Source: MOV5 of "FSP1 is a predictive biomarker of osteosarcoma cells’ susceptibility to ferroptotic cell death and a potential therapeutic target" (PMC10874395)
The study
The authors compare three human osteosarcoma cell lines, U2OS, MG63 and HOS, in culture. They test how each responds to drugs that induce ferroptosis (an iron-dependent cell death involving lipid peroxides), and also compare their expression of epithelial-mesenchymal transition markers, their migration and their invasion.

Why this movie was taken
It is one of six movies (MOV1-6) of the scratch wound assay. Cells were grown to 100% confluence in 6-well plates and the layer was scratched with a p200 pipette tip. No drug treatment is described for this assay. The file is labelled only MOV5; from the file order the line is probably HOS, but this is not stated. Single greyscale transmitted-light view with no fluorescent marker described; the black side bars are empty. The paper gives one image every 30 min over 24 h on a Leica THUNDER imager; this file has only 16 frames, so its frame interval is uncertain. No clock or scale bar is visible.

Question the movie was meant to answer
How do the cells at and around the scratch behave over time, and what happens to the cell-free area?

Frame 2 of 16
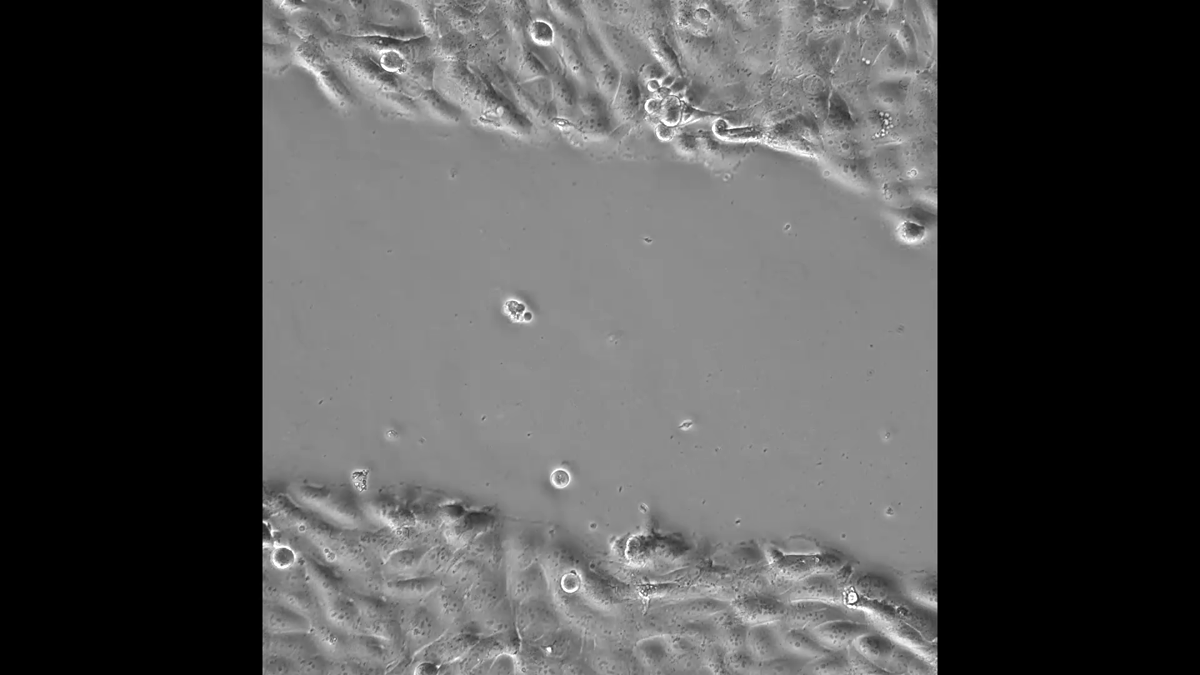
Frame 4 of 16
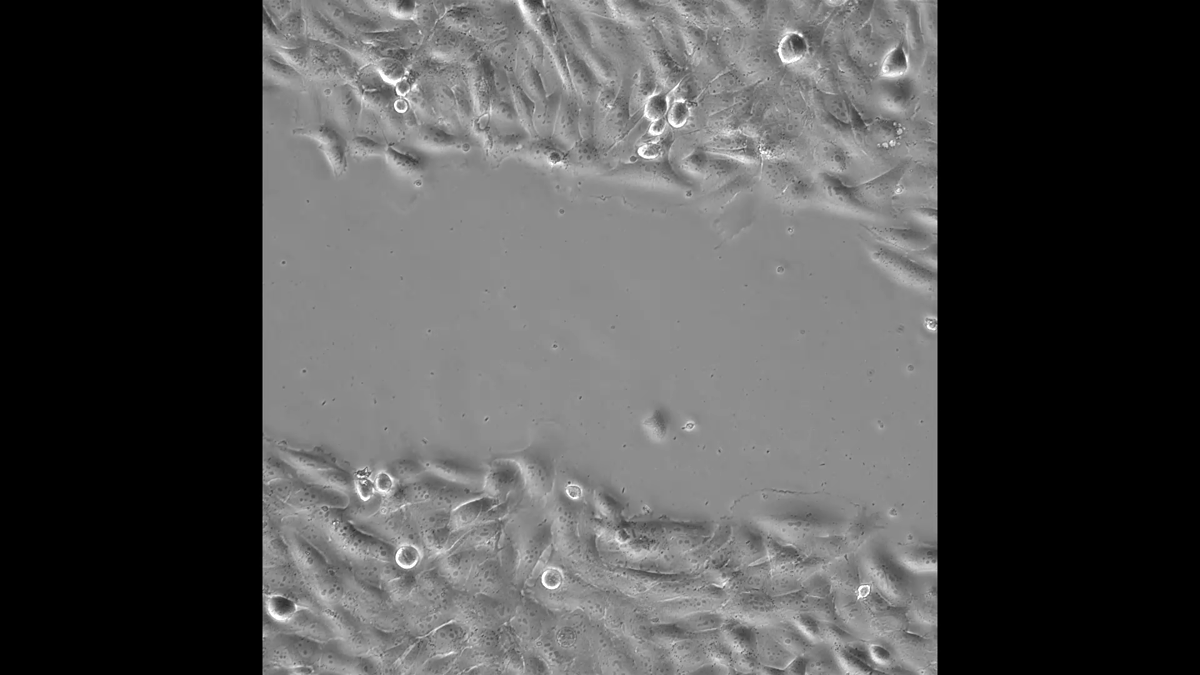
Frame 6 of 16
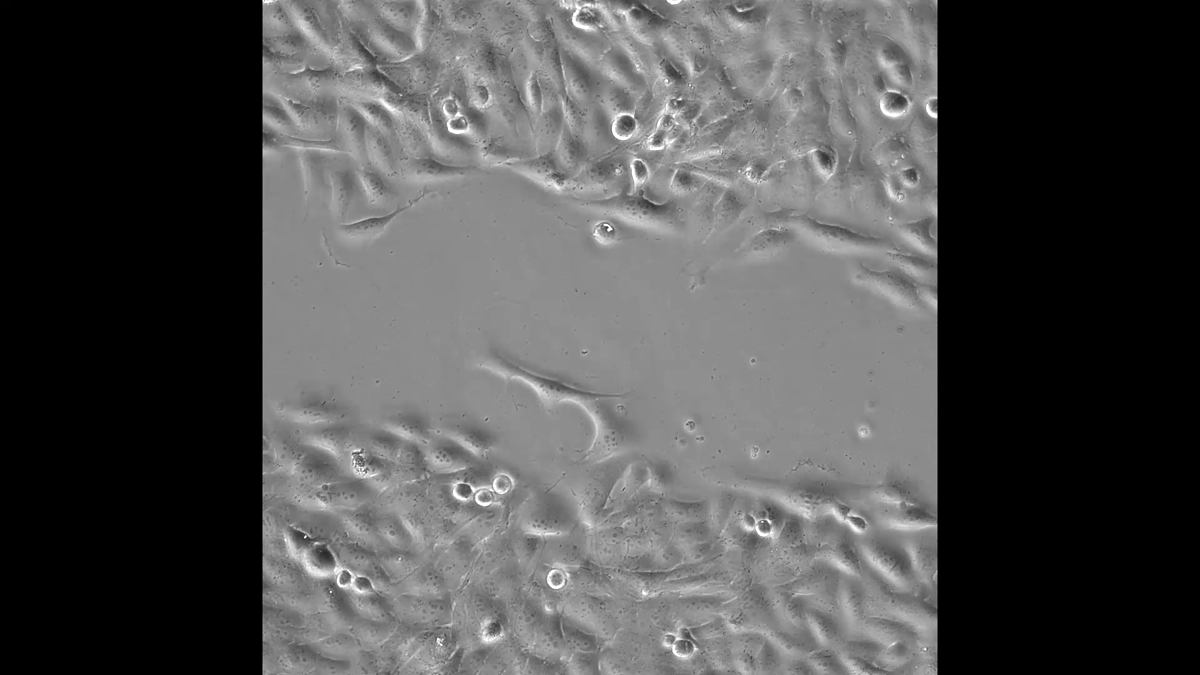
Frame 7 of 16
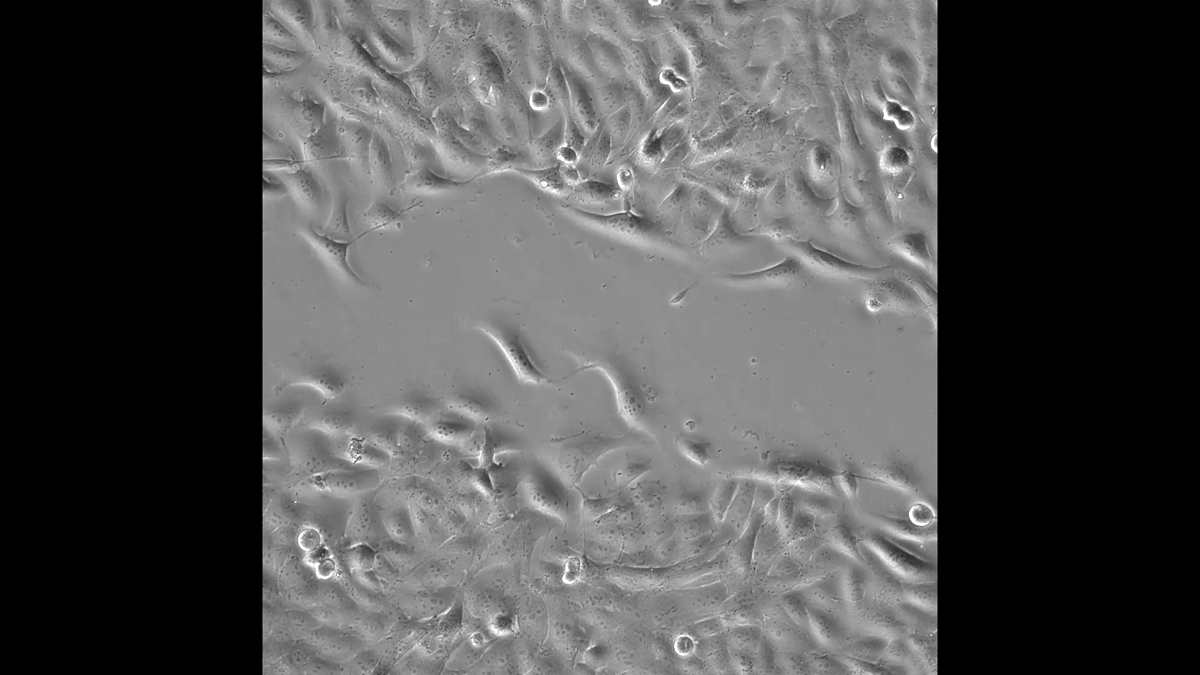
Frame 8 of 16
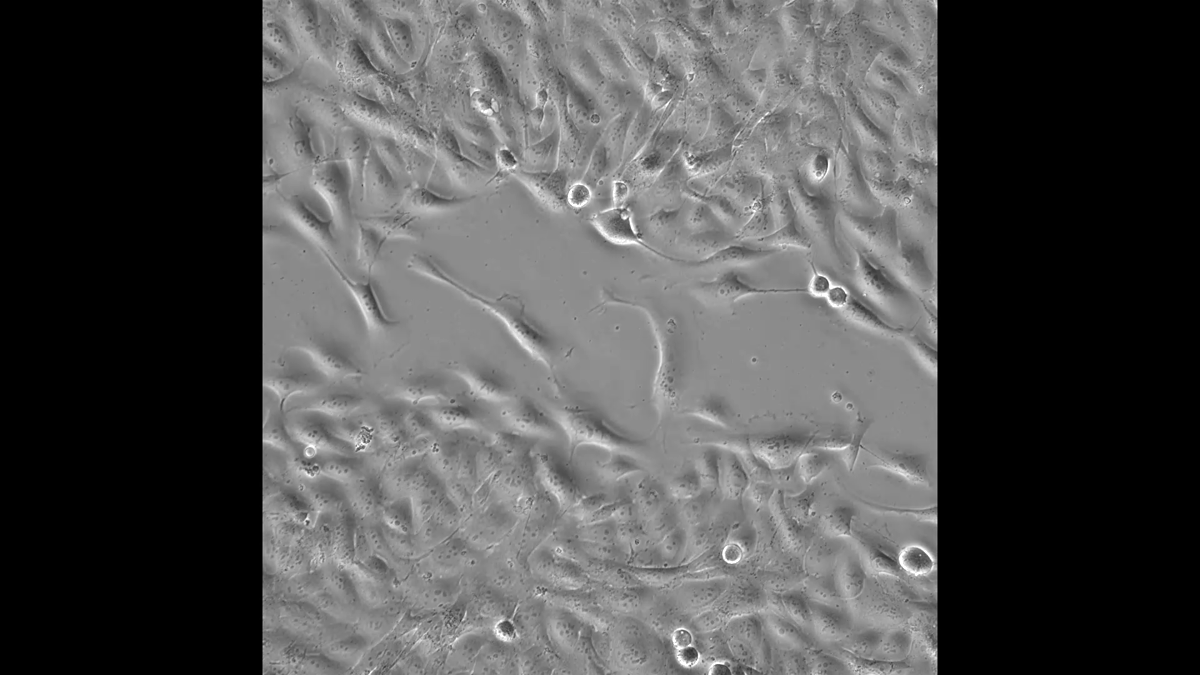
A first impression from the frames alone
Both leaders come from the same damaged, sparsely covered notch in the margin. Seen: in frame 2 the notch is bridged by a very thin, smooth layer. In frame 4 a lamella bulges from this place, and in frame 5 the first leader extends from it on a long stalk. The second leader is linked to the first and keeps its rear near this site, and a further cell follows in frame 9. Most of the rest of the lower margin advances as a sheet. Inference: low local cell density, or fewer lateral contacts after scratch damage, may select leaders, instead of any cell being able to break away. The notes describe the leaders but do not connect them to the notch.

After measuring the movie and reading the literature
Three breakaway cells leave one wound-edge dip
In one scratched layer of HOS bone cancer cells, the two cells that first broke away from the lower edge, and one that followed, trace back to the same shallow dip, but across six movies dips released outgrowths no more often than chance.

The decisive test came out against the claim. If dips chose the leaders, outgrowths should sit over initial dips more often than dips occupy the margin. Over 12 margins in six movies they do not: 5 of 29 at frame 6, with 5.9 expected; 5 of 26 against 5.2 at frame 5; 4 of 27 against 5.6 at frame 8. In the two HOS movies the frame 6 count is 2 of 10 against 1.8. The same test does pick out the case the first reader saw. At the strictest cut-off it gives 5 against 3.7, so a weak bias by deep dips remains possible. Peaks are automatic and not all are true leaders.

The local event is real. The lower margin of this HOS wound has a shallow dip at x 500-600, on average 17-20 px deep against flank roughness of 4-6 px, after a stage jump between frames 1 and 2 is corrected. Two leaders and a third, later cell, 3 of 3 followed by eye, come from it. Two details need correcting: the 'long stalk' of leader 1 in frame 5 includes the body of leader 2, and leader 2 carries its rear away by frame 8.

'Damaged' and 'sparsely covered' are weaker. The debris clump lies beside the dip and sends out no leader. A smooth film covers half the dip in frame 2, but frame 1 texture there is mostly ordinary. Density, junctions and forces cannot be tested without markers, so the cause is open.

Examples by eye point both ways. MOV1 has a lasting wedge at a rim gap, though its measured depth is only 0.8 px; one MOV3 cell leaves near a recess of 5 px. MOV4 lower, MOV3 right and MOV5 upper left have outgrowths without a dip. Dips do fill in faster (mean r -0.25 to -0.39), but this shares its starting position with the measure of advance; front position at frame 6 is nearly unrelated to initial depth (mean r 0.10). Rim texture has no pooled relation to advance, with one exception in MOV4 lower.

The source paper treats only covered area. Fig. 2B shows the stepped edge in a still; none of the four supplements adds anything on leaders. The nearest opened paper, PMC6110746, already reports new leaders from existing outgrowths and leader spacing unaffected by imposed curvature in epithelium. What is left is one HOS anecdote plus a null count.

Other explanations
(a) Low density or fewer lateral contacts select leaders, 15%. For: smooth film in frame 2, MOV1 rim gap. Against or missing: density and contacts need a nuclear or junction marker and could not be tested; most of the dip has ordinary texture in frame 1. (b) Damage selects leaders, 5%. The visible clump is beside the dip and that stretch sends out no leader by eye; rim texture, a rough proxy for damage, does not predict advance (mean r -0.01, -0.08, -0.01 at frames 2, 4, 6), although one margin, MOV4 lower at frame 4, has r -0.59 (P 0.00 by shifting). (c) Margin free of a rolled rim starts earlier, 8%. Fits MOV1 upper; same pooled rim result gives no support. (d) Drift or wrong tracking, 2%: large jump only between frames 1 and 2; substrate debris stable afterwards by eye. Measurement that could seem to favour dips: advance correlates negatively with initial position (mean r -0.25, -0.35, -0.39; MOV5 lower -0.68, -0.79, -0.43). It shares the starting position on both axes and shows dips filling in, not leaders being selected.

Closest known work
Nearest, opened by passages: PMC6110746, MDCK sheets. Leaders emerge at spaced places, further leaders from existing outgrowths, also in scratch wounds; imposed beak-shaped curvature did not change leader spacing; followers' forces are proposed to elect leaders. Same: several leading cells from one outgrowth, margin shape not decisive. Differs: epithelial, outward beaks, forces measured. Left as new: only one HOS example and a null count for dips in three osteosarcoma lines. PMC4776176 opened: endothelial leaders have about twice the free perimeter and more discontinuous junctions, measured after they formed. PMC3167843 opened: free space separated from damage; space alone suffices for leading-edge movement. PMC12527913 and PMC10482382, abstracts only: crawling at convex edges, purse-string or actin cable at concave edges. PMC11023636, abstract only: PIEZO1 and leader formation.

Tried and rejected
Dip test across all 12 margins: no excess of outgrowths at dips. Limits: outgrowths are automatic peaks (prominence 25 px), not verified leaders; some are floating cells or debris; peaks can shift sideways; in MOV5 frame 8, 153 columns had no gap and were interpolated. The first run stopped on those columns and was repeated. Rim texture as damage: no pooled relation. Dip depth against advance: negative but confounded. Texture as density: ranking changes between frames 1 and 3. Tests not possible here: nuclear density, junctions, forces, deliberately patterned dips.

